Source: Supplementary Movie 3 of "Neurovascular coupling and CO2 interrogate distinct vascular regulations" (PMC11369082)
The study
The authors image vessels of the barrel cortex in sedated (dexmedetomidine) mice through a chronic cranial window, and test how inhaled CO2 and whisker stimulation act on brain vessels and the cells around them.

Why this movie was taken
It is a single example of an arteriole recorded during CO2 inhalation, with tissue landmarks used to check for brain movement. Two-photon microscopy, one panel. Red is H-Ruby coupled to 70 kDa dextran, injected intravenously, which fills the vessel lumen; it is a pH sensor, brighter when pH falls. Small autofluorescent spots lie in the tissue 20-30 µm from the vessel wall (top right and bottom centre). The standard short stimulus in the study is 20% CO2 for 10 s, in another movie given from 10 to 20 s; the exact dose and timing are not stated for this movie, and no stimulus mark is seen in the two frames checked. The clock runs from 00:00 to 00:59 (read as min:s), 177 frames, about 3 per second. Scale bar 10 µm.

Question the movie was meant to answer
Do the vessel's width, the dye's brightness or the position of the tissue spots change during the recording, and if so, when?

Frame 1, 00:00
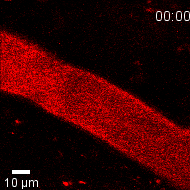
This cortical arteriole carries blood into the barrel cortex, and the smooth muscle around its endothelium, unlabelled here, sets its calibre by holding a partial contraction. In such vessels, inhaled CO2 crosses readily from blood into wall and tissue and forms carbonic acid. The resulting acidification, together with signals from surrounding cells, is known to relax the muscle, widening the lumen and raising flow. The experiment can follow two of these steps in one vessel: H-Ruby-dextran should brighten if plasma pH falls, and its outline reports lumen diameter. The autofluorescent spots in the tissue show whether an apparent change is really brain movement, although a widening vessel could also push nearby tissue.

At 00:00 the arteriole is open and perfused with labelled plasma, its lumen roughly 25-30 µm across. Along much of its length the dye is brighter near the wall than in the core, probably because red cells, which exclude dextran, crowd the centre and leave a plasma-rich layer outside. The surrounding tissue stays nearly dark, as expected if the blood-brain barrier retains the 70 kDa dextran. This is probably the resting state before CO2, with muscle tone also shaped by dexmedetomidine, but one frame cannot show how much tone remains or give an absolute pH.

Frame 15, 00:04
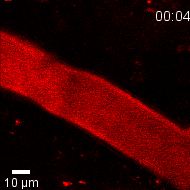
Over these first four seconds the arteriole holds close to its resting calibre. The lumen neither widens as a whole nor clearly brightens, so there is no sign yet that plasma has acidified or that the smooth muscle has relaxed. The wall becomes slightly more indented along the upstream-or-downstream stretch (flow direction is unknown) where the dye is most uniform, and the lumen there may narrow by about 1 µm. This could be a small fluctuation in muscle tone, as cerebral arterioles often show at rest, but it is near the limit of what the blurred edge can resolve.

The autofluorescent spots keep their places on both sides, so the brain has not moved appreciably in the image plane. The smoother plasma signal after the first second probably reflects frame averaging rather than a change in dye or pH. The interval therefore serves as a baseline, although CO2 could already be on its way from the lungs without a visible effect.

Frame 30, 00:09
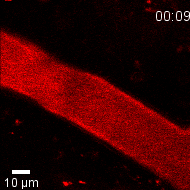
The arteriole still holds its resting tone, with no dilation through 00:09. The lumen narrows slightly, by about 0.5 µm on average, which continues the drift of the first seconds and is the opposite of a CO2 response. Where the plasma signal is most even, nearly all of this comes from one side: the wall opposite the notch eases inward by about 0.6 µm while the notched wall stays put. A slow fluctuation of smooth muscle tone could do this, as could a slight tilt or change of depth of the vessel in the optical section. Farther along, the calibre falls by about 0.4 µm.

H-Ruby rises by less than 2% around 00:07 and falls back, so plasma acidification is not detectable yet, and this shows how much the signal wanders without CO2. The duller patch in the mid-lumen stays in roughly the same place for seconds; it probably reflects a standing red-cell-rich flow pattern or shadowing from above, since individual cells would sweep past. The autofluorescent spots hold their positions, arguing against bulk in-plane brain movement and extending the baseline.

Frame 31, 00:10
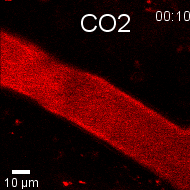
CO2 delivery begins here, going by the label that appears at 00:10, but the arteriole has not yet responded. Its lumen outline is the same as a second earlier, H-Ruby in the plasma is no brighter, and the autofluorescent spots have not moved. The smooth muscle is therefore still holding its resting tone, and no fall in plasma pH is detectable.

A lag is expected: the gas must reach the alveoli, load into pulmonary blood and travel through the heart to the cortex, which in a mouse probably takes a second to a few seconds, plus any delay in the gas line. Carbonic anhydrase in red cells then speeds the hydration of CO2 to acid, and muscle relaxation needs further time. If that order holds, the dye should brighten before the lumen widens.

The label also corrects the suggestion at 00:04 that CO2 might already be on its way: the first ten seconds now look like true baseline.

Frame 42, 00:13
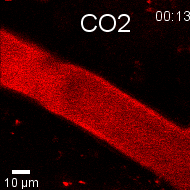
The plasma in this arteriole is probably acidifying by 00:13, about three seconds into CO2 delivery, before the vessel dilates. H-Ruby climbs steadily from about 00:11 and is now about 7% brighter than during baseline, in the duller-core stretch as much as in the brightest one. The baseline wandered by only about 2%. H-Rubies brighten on acidification (PMC5950754), so this fits the first CO2-loaded blood reaching the cortex. The brightest tissue spots do not brighten with it, so a general gain in signal is unlikely, although a change in red-cell content could contribute. Each frame blends about two seconds or more, so the true onset is uncertain by about a second.

Mean calibre is still within its baseline range. Just beyond the notch, one side of the wall bulges outward by about 1-2 µm while the opposite side barely moves. This could be early, uneven relaxation of smooth muscle or a local fluctuation in tone. The tissue spots stay in place, so in-plane brain movement does not account for the bulge. Most of the muscle is still holding its tone, so the dye signal leads any general widening.

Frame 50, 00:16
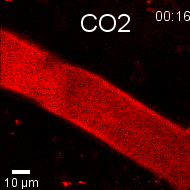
The plasma signal in this arteriole keeps rising to 00:16, six seconds into CO2 delivery, while the smooth muscle is only about to give way. H-Ruby is now about 11% brighter than baseline, and by 10-12% in every stretch, which strengthens the case for plasma acidification. The brightest autofluorescent spots do not brighten with the dye, which argues against a general gain in signal, although red-cell content could still add to it.

Mean calibre rises by only about 0.3 µm and remains within the range seen during baseline. The bulge just beyond the notch does not grow. The wall opposite it eases outward by about 0.3-0.4 µm along the whole visible length, the first coordinated outward movement, though too small to call dilation alone. The tissue spots move by about 0.2 µm or less.

Acidification therefore precedes relaxation here, by several seconds. That order is expected if CO2 and acid must first reach the wall and surrounding cells, and the muscle then needs time to lower its tone.

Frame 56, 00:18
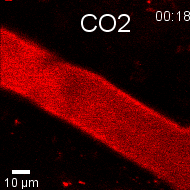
The arteriole begins to dilate between 00:16 and 00:18, six to eight seconds after CO2 delivery began. The lumen widens by about 1.1 µm, to about 30 µm, and by a similar amount in every stretch. Both walls move outward: about equally where plasma signal is strongest, and mainly the wall opposite the notch farther along. Two walls separating along the whole visible vessel is what relaxing smooth muscle under blood pressure would produce, unlike the one-sided shifts of baseline. In other work, CO2 and acid dilate arterioles of the mouse somatosensory cortex in slices (PMC7521922), so the wall can respond without raised blood pressure, although pressure is not measured here.

H-Ruby reaches its maximum around 00:17, about 12% above baseline, and then slips by about 1%. The dye therefore peaks as the dilation is getting under way. The tissue spots opposite the notch move by only about 0.2-0.4 µm, too little to explain the widening as brain movement.

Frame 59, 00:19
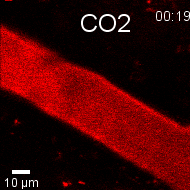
The arteriole is dilating steadily at 00:19, about nine seconds into CO2 delivery. The lumen gains another 1.1 µm in one second, the fastest widening so far, and now measures about 31 µm. All stretches take part: the gain is about 1.4 µm where plasma signal is strongest and 0.9-1.1 µm elsewhere. Both walls move outward, the notched wall most in the brightest stretch and the opposite wall most farther along. Smooth muscle is therefore probably relaxing along the whole visible vessel, with the balance between the two sides set by local tone, wall stiffness or what the wall is resting against.

H-Ruby drops from about 11% to 9-10% above baseline. The plasma still appears more acid than at rest, but the signal no longer rises while CO2 is being given. Faster flow, a different red-cell content or the wall moving through the optical section could all dim the dye without a pH change.

The tissue spots lie within about 0.6 µm of their starting places, so in-plane brain movement is not responsible.

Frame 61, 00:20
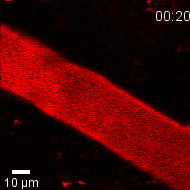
CO2 delivery probably ends here, since the label present from 00:10 is gone at 00:20. That matches the study's standard 10 s pulse, although the dose is still not stated. The arteriole is still widening as the gas stops: the lumen gains a further 0.8 µm to about 32 µm, with both walls moving outward in every stretch. Over the whole pulse it has widened by nearly 4 µm, about 13%, almost all of it after 00:16.

H-Ruby is about 9% above baseline and falling slowly, so plasma probably remains more acid than at rest. The tissue spots are displaced by no more than about 0.6 µm.

No immediate recovery is expected. Blood already loaded in the lungs is still travelling to the cortex, and CO2 held in blood and tissue needs several breaths and continued flow to wash out. Smooth muscle relaxation also lags the acid signal, as it did at the start, so the peak of the dilation may still come after the gas stops.

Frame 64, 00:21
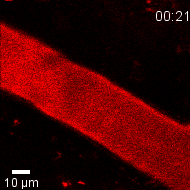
The arteriole keeps dilating at 00:21, about one second after the CO2 label disappears, so relaxation of its smooth muscle outlasts the gas. The lumen widens by about 0.9 µm to nearly 33 µm, in all stretches. Where plasma signal is strongest, the notched wall supplies most of the gain, about 0.8 µm. Farther along, the two walls share it about equally. The notch itself is filling out as the narrowest part of the vessel opens.

H-Ruby dims to about 7-8% above baseline. The dye and the diameter are now moving in opposite directions: plasma is probably returning toward its resting pH while CO2 and acid already in the wall and tissue still hold the muscle relaxed. The dimming could partly reflect flow or red-cell changes.

The tissue spots opposite the notch have shifted by about 0.4-0.8 µm, mostly along the vessel, and the spots at the far edge on the notch side hardly at all. Such small, unequal shifts cannot produce two walls separating by 4-5 µm.

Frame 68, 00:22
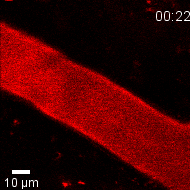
The arteriole is close to its widest at 00:22, two seconds after the CO2 label disappeared. The lumen gains another 0.7 µm, about equally in every stretch, and reaches nearly 34 µm, about 18% wider than just before CO2. The widening is slowing, as if relaxation were nearly complete or rising wall tension were balancing blood pressure.

H-Ruby falls quickly, from about 7-8% to about 4% above baseline in little more than a second. Fresh blood with less CO2 has probably reached the cortex, so plasma pH recovers first and the muscle follows later. Electrical coupling through the endothelium could help keep the relaxation uniform along the vessel, but this movie cannot test it.

On the side opposite the notch, the wall stands about 1.5-4 µm farther out than before CO2, whereas landmarks deeper in the tissue have moved by about 1 µm or less. A faint spot next to that wall seems to have travelled outward with it. Tissue or fluid between the wall and the landmarks must therefore have yielded.

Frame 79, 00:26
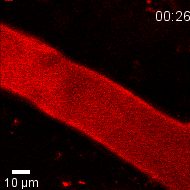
The arteriole reaches its peak dilation at about 00:24, four seconds after the CO2 label disappeared, and then begins to narrow. At the peak the lumen averages 34 µm, about 20% wider than just before CO2. The dilation is larger at the narrow notched part, roughly 25-35%, than in the duller-core stretch, about 16%. A region with more resting tone has more to give up, though a change in how the optical section cuts the wall there could add to it.

By 00:26 the lumen is about 33.5 µm. The wall opposite the notch turns back first, moving inward by 0.4-0.6 µm since 00:22, while the notched wall is still slightly farther out. Some smooth muscle is therefore probably regaining tone as residual CO2 washes out, although falling pressure would also let the wall recoil.

H-Ruby is back to within about 2% of baseline by 00:23-00:26, so the plasma signal recovers before the calibre does. The tissue spots opposite the notch start drifting back toward their original places.

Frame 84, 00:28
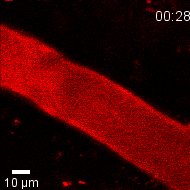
The arteriole is recovering from its dilation between 00:26 and 00:28, about eight seconds after the CO2 label disappeared. The lumen narrows by about 0.9 µm to 32.5 µm, in every stretch and with both walls moving inward, the wall opposite the notch slightly more. The vessel is still about 14% wider than before CO2, so this is a return toward resting calibre and not yet a constriction.

Smooth muscle probably regains tone as CO2 leaves the blood and tissue and pH recovers around the cells. A fall in blood pressure letting the wall recoil would look the same, since only the lumen is labelled.

The autofluorescent spots move back by only a fraction of a micrometre, too little to explain the narrowing. H-Ruby rises by about 1%, to 3% above baseline, which is too small to read as renewed acidification; a lumen that narrows while its dye stays near rest fits recovery after the acid signal has passed.

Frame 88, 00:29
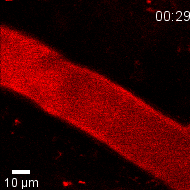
The arteriole goes on returning toward its resting calibre at 00:29, about nine seconds after the CO2 label disappeared. The lumen loses another 0.9 µm and is now 31.6 µm, about halfway back from its peak. Each wall moves inward by roughly 0.3-0.6 µm in every stretch, so this is real narrowing and not a sideways shift.

The dilation has lasted about ten seconds at half its height, similar to the CO2 pulse but displaced later by roughly nine seconds. That delay fits the time needed for gas to reach the cortex, for the wall to relax and then for CO2 to wash out and tone to return. Dilation of other vessels on the same tree could also lower pressure here and help the wall recoil, which the movie does not test.

The tissue spots shift by only about 0.2 µm more toward their starting places. H-Ruby is within about 2-3% of baseline, so no pH step drives this narrowing.

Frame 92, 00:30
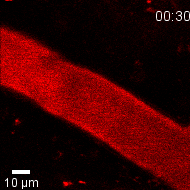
The arteriole narrows by a further 1.1 µm to about 30.5 µm at 00:30, about ten seconds after the CO2 label disappeared, as its smooth muscle probably continues to regain tone. Every stretch takes part and both walls move inward. The larger step is now at the notched wall where plasma signal is strongest, about 0.9 µm, the part that had yielded most. Regions that relaxed most are therefore also recovering most.

The rate, about 0.8 µm per second, is slower than the fastest widening near 00:19, about 1.2 µm per second. The steady course favours a slow return of tone or pressure over heartbeat-scale pulsation, which would reverse several times a second and would in any case be blurred by averaging.

The autofluorescent spots are within about 0.3 µm of their original places. H-Ruby is about 2% above baseline, so plasma pH appears near rest. The dye outlines only the lumen, leaving active contraction and passive elastic recoil indistinguishable here.

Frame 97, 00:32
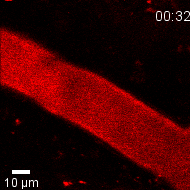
The arteriole is nearly back to its resting calibre at 00:32, about twelve seconds after the CO2 label disappeared. The lumen loses another 1.1 µm and measures about 29.4 µm, within the range of the first ten seconds. Both walls draw inward along the whole visible length, the notched wall by about 0.9 µm where plasma signal is strongest and the opposite wall by about 0.4-0.6 µm throughout.

A small autofluorescent spot beside the wall opposite the notch stands out clearly again, back where it lay before CO2. It probably belongs to the vessel's outer wall or the tissue touching it, pushed aside during dilation and now released, although blur from the lumen hid it at the peak.

The other tissue spots are within about 0.3 µm of their starting places. H-Ruby is about 4% above baseline, slightly up on 00:30, and shows no alkaline rebound. Returning smooth muscle tone is the likeliest cause of the narrowing, with pressure recoil still possible.

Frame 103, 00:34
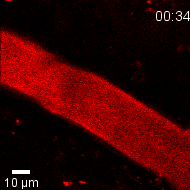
The arteriole completes its recovery by 00:34, about fourteen seconds after the CO2 label disappeared. The lumen narrows by a last 0.9 µm to about 28.5 µm, the same as just before CO2, so the smooth muscle has probably regained its earlier tone. Both walls move inward in every stretch, the notched wall about twice as far as the other where plasma signal is strongest. The notch is pronounced again, as at rest, which suggests that the local narrowing reflects a persistent feature such as tighter muscle, a stiffer wall or the geometry of the vessel.

The whole dilation, from its start near 00:17 to this return, has taken about 17 s. Active recontraction and elastic recoil from falling pressure remain indistinguishable.

The autofluorescent spots are within about 0.5 µm of their original places, some of them slightly past these toward the vessel. H-Ruby is about 3% above baseline, so no clear plasma pH change accompanies the end of the recovery.

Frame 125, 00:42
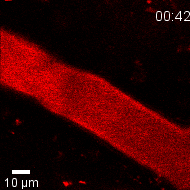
The arteriole narrows by about another 0.9 µm between 00:34 and 00:38, then holds near 27.6 µm to 00:42, about 22 seconds after the CO2 label disappeared. This is about 3% below its calibre just before CO2, a slight undershoot at most. The extra narrowing occurs in every stretch and is greatest at the notched wall, where the notch becomes a little deeper. Smooth muscle may briefly hold more tone than before, for example if stimulated breathing washed CO2 out below its resting level. The vessel was already narrowing slowly during baseline, however, so drift or vasomotion could explain the difference.

H-Ruby rises a second time, to about 7% above baseline at 00:40, and falls to about 5% by 00:42. This is smaller than the rise during CO2 and coincides with the smallest lumen. An alkaline washout would dim the dye, so the brightening does not support that explanation; a change in red-cell content or optical depth may be more likely than a second acidification.

The autofluorescent spots hold within about 0.3 µm of their original places.

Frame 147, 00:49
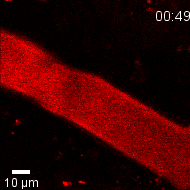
The arteriole widens slightly to 00:49, about 29 seconds after the CO2 label disappeared, and is back within about 1% of its calibre just before CO2. The lumen gains about 0.5 µm to 28.2 µm. It widens by 0.7-0.9 µm both where plasma signal is strongest and in the duller-core stretch, while the segment between them only shifts: just beyond the notch one wall moves inward by about 0.5 µm and the opposite wall outward by as much. The slight undershoot has therefore mostly gone, probably through a small fluctuation in smooth muscle tone or pressure.

H-Ruby declines from about 5% to about 2% above baseline, so the second, smaller rise in plasma signal fades as the lumen regains width. That inverse relation would fit a change in red-cell content or optical depth, though a small pH change cannot be excluded.

The tissue spots stay within about 0.2 µm of their original places, so in-plane brain movement is not involved.

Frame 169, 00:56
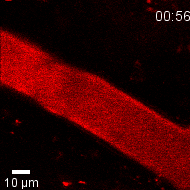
The arteriole remains at its resting calibre at 00:56, about 36 seconds after the CO2 label disappeared. Mean lumen width changes by only 0.2 µm, to 28.0 µm, within about 2% of the value just before CO2, so smooth muscle tone appears recovered and stable. Local changes nearly cancel: just beyond the notch one wall eases outward by about 0.5-0.9 µm while the opposite wall holds, and where plasma signal is strongest both walls move inward by about 0.3-0.4 µm. These are of the same order as the baseline fluctuations and show how much the wall wanders without CO2.

The duller mid-lumen patch becomes less distinct by the end. Because the rest of the plasma signal does not clearly change, a different red-cell distribution or optical depth is more likely than a local pH change. H-Ruby is about 1% above its starting level, so plasma pH is probably at rest. The autofluorescent spots hold within about 0.3 µm, arguing against bulk in-plane brain movement.

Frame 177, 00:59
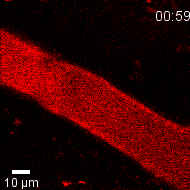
The arteriole ends the recording at its resting calibre, about 39 seconds after the CO2 label disappeared. The lumen averages 28.2 µm, against 28.5 µm just before CO2. Just beyond the notch, one wall bulges outward by about 1-1.7 µm while the opposite wall moves inward by about 0.3 µm. The same place bulged by a similar amount at 00:13, so it seems to be a spot where the wall fluctuates with or without CO2. That makes the early bulge a poor sign of the response.

H-Ruby remains about 1% above its starting level and only looks grainier, because fewer frames are averaged at the end, so there is no sign of acidification.

Overall, the plasma signal rose from about 00:11, peaked around 00:17 and was nearly back to rest by 00:23. The lumen widened from about 00:17, peaked at about 00:24, roughly 20% above its pre-CO2 width, and recovered by about 00:34. The acid signal therefore led the dilation by several seconds and ended before it, as expected if CO2 relaxes the muscle with a delay.

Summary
This cortical arteriole is set by smooth muscle tone. Here the CO2 label appears at 00:10 and is gone at 00:20. H-Ruby, which brightens on acidification (PMC5950754), rises from about 00:11 along the whole visible lumen and peaks around 00:17, about 12% above baseline. The lumen stays in its baseline range to 00:16. It then widens along its whole visible length, with both walls moving outward, and peaks at about 00:24: 34.0 µm against 28.5 µm just before CO2, about 20%.

The dye is nearly back to rest by 00:23, while the vessel is still near its widest. The lumen returns to its pre-CO2 width by about 00:34 and stays within about 3% of it to 00:59. The likely sequence is plasma acidification, relaxation of smooth muscle after several seconds, pH recovery and then return of tone. Acid and CO2 dilate arterioles of the mouse somatosensory cortex in slices (PMC7521922). In the study's movie of another arteriole, brief CO2 also gives a dilation that peaks after the gas stops. One vessel without a no-CO2 trial cannot prove cause, and pressure was not measured.

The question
Answered for this vessel. Width: yes, from six to eight seconds after CO2 onset, peaking at about 00:24 and at least half its height from about 00:19 to 00:29. Brightness: yes, from one to three seconds after CO2 onset, since each frame blends about two seconds or more, and therefore well before the widening. Red-cell content or flow could contribute to the dye signal, which is not ratiometric. Position: tissue spots 10 µm or more from the wall move by about 1 µm or less and return by 00:32; the far landmarks on the notch side are fixed within about 0.2 µm near the edge and move by about 0.7 µm elsewhere. Brain movement cannot explain two walls separating by more than 5 µm.

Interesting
The tissue next to the arteriole seems to absorb most of the dilation. Opposite the notch, the wall moves outward by about 1.5-4 µm and a faint spot beside it by about 2 µm, but landmarks 10-25 µm away move outward by only about 0.4-0.7 µm, part of which may be a shift of the whole field. Perivascular space may be compressed; around penetrating arterioles in sleeping mice, vessel size changes are mirrored by that space (PMC9941497). Confidence is moderate. A labelled perivascular space and a z-stack would test it.

The wall yields unevenly. The narrow notched part widens by roughly 25-35%, the duller-core stretch by about 16%, so the notch partly fills out and then returns. More resting tone there, or tilt in the optical section, could explain this. Confidence is moderate for the pattern and low for the cause. Labelled muscle with a calcium reporter would help.

H-Ruby starts to dim near 00:17-00:18, before the CO2 label ends, and brightens again to about 7% near 00:40, when the lumen is narrowest, about 3% below its pre-CO2 width. Flow, red-cell content or depth may add to the pH signal. Confidence is low about cause and about a true undershoot, because baseline was drifting. A pH-insensitive dye alongside, repeated trials, end-tidal CO2 and blood pressure would decide.

